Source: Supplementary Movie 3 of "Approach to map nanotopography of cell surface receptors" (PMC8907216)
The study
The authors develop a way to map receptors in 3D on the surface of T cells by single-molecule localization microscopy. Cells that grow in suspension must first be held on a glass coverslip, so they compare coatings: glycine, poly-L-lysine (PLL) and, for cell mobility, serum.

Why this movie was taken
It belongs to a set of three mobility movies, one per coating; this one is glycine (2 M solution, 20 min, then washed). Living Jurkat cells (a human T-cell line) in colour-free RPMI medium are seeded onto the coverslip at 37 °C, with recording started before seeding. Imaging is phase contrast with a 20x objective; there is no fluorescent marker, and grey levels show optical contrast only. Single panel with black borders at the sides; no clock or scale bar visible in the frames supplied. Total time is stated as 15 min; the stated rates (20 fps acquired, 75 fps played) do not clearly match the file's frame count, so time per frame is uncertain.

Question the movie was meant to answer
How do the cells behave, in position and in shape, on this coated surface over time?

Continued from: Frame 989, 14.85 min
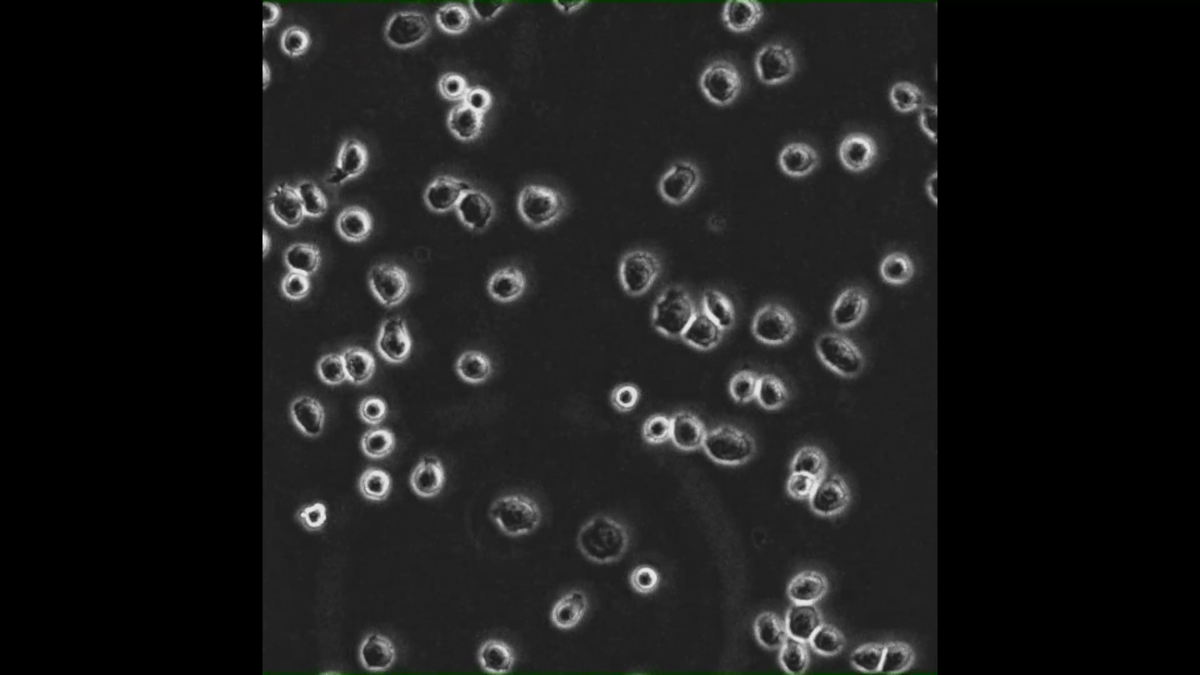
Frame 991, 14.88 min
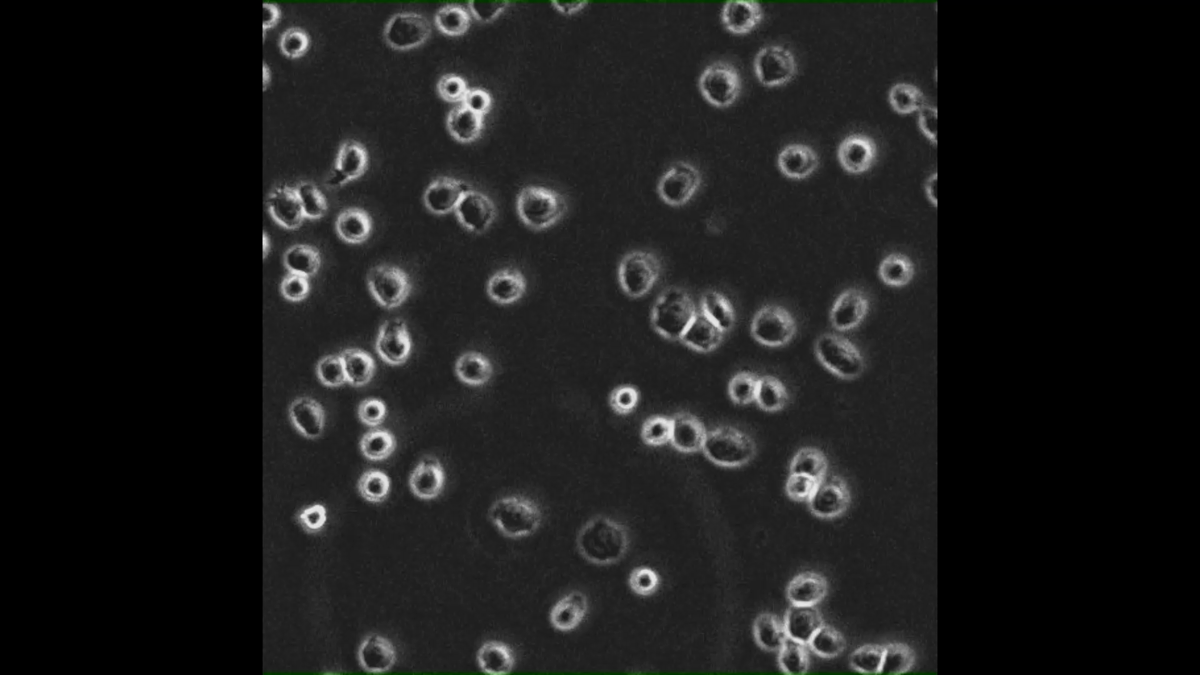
The Jurkat cells did not visibly change over these last two seconds or so. Every cell shifts by the same tiny amount in the same direction, isolated or touching, so the field itself moved and no cell crawled or slipped. Outlines and knobs look softer throughout, which reflects a less sharp image and not bleb retraction.

The knobbed end of the cell beside the lower left-hand pair, the upper-left cell's tail and the straight shared edges in the clusters all persist. That fits the pace seen earlier, when lobes took from several seconds to minutes to form, merge or withdraw, probably as actin and myosin rebuilt the cortex beneath them. The large lower-central cell stays faint, so damage there is still unresolved.

The recording therefore ends with cells held in place but caught at different stages of shape change. Only weak flow tested that hold, so its strength remains unknown.

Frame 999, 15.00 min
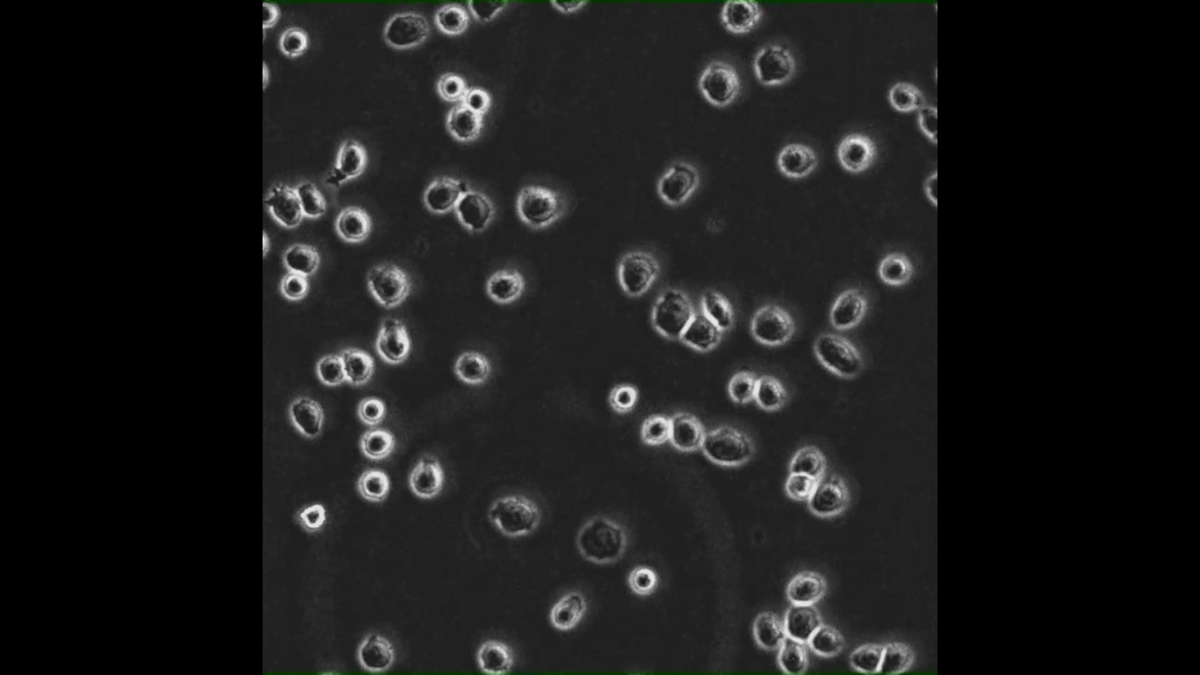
The held Jurkat cells show no net change in these last seven seconds or so. All of them move together by the same tiny amount, then stay still, so the whole field shifted and no cell crawled. Restored focus sharpens granules, shared edges and the points on the upper-left cell's tail almost at once, too abruptly to be new protrusion.

The fine structures that can be compared across the blur are the same before and after it. The oval cell near the bottom keeps the dark pocket at one end, and the outer cell of the uppermost left-hand pair keeps its crown of spikes. Seven seconds is short beside the quarter of a minute to a minute that most lobes and spikes took to form or withdraw.

The large lower-central cell remains faint, so damage there stays unresolved. The answer for glycine stands: positions are stable under weak flow while shapes keep changing, and neither directed migration nor a clear thin lamella has appeared.

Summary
Jurkat cells are suspension T cells, kept round by a contractile actin cortex. Here they sank in a shared current, slid with shortening steps, and stopped near the glass, often after slipping around neighbours (0–1.6 min). Weak contacts with the coating probably accumulated until they resisted the flow, although slower fluid at the wall could explain some of the slowing. Arrivals had nearly ended by 2.5 min.

The held cells then remodelled in place. Lobes and knobs formed and withdrew, most conspicuously around 2.5–5 min, as expected when membrane bulges off the cortex and actomyosin pulls it back. From about 5 min a few cells, and by 10 min many, became broader and dimmer. Some recovered part of their contrast (11–14 min), while others kept broadening to the end. Late on, a few grew thin dark spikes that look like actin-supported fingers rather than blebs. No directed crawling or clear thin lamella appeared. Times are approximate.

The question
On glycine, landed Jurkat cells hold position but not shape. Cells followed from 2.5 to 15 min moved a median of about a third of a compact cell diameter, nearly all less than one diameter, although newcomers slipped at first (0.2–1.6 min). Shape changed throughout: lobed and elongated at 2.49 min, often broader and smoother at 10.04 and 15.00 min, with a compact minority.

The companion movies give the comparison. On serum, tracked cells travelled about three diameters between 2.5 and 6.5 min, mostly in one direction, as expected of rolling in a current. On PLL they stayed nearly as still as on glycine. The dark area inside the halo roughly doubled on glycine between 1.6 and 15 min, grew by about half on PLL and did not grow on serum. Broadening therefore goes with being held, which favours flattening on the glass over a general effect of medium or imaging. It does not exclude coating-induced damage.

The movie answers clearly for position under weak flow and for outline. It answers only partly for adhesion strength and surface shape, because nothing stronger tested the grip, and phase contrast shows neither contact area nor microvilli. A companion TIRF movie of one CD4-GFP cell on glycine shows a contact fringed with thin fingers that enlarges within minutes and later becomes smooth and rounder. Spreading at the glass can therefore occur on this coating, with fine protrusions barely seen here.

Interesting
1. Lobes come before broadening, and they do not need glycine. Lobes are common at 2.49 min and most cells are smoother by 10.04 min. Serum and PLL cells are lobed early too, but serum cells then become round without broadening. Early lobing is probably a general response after plating, whereas broadening depends on the surface. I am fairly sure of the order, less of the cause. Test: image labelled F-actin and myosin on all three coatings, and inhibit myosin or ROCK.

2. Broadening is asynchronous and partly reversible. Two left-hand cells regained roughly half of their lost halo (11–14 min), arguing against lasting leakage in them. The large lower-central cell stayed faint, yet its interior kept rearranging, unlike a static ghost cell in the PLL movie. Damage is possible there but less likely than a living, flattened cell. Test: add a viability dye, and measure contact area by interference reflection and volume in 3D.

3. Neighbours often separate easily at first (0.3–0.7 min), yet broadened clusters later share straight edges (10.04, 15.00 min). On serum, rolling cells gather into pairs and chains but stay round, so cell–cell adhesion probably exists, and the straight edges may come from crowding as cells broaden. The edges are clear, their cause is a guess. Test: block LFA-1 or ICAM-1, chelate divalent cations, or pull pairs apart with micropipettes.

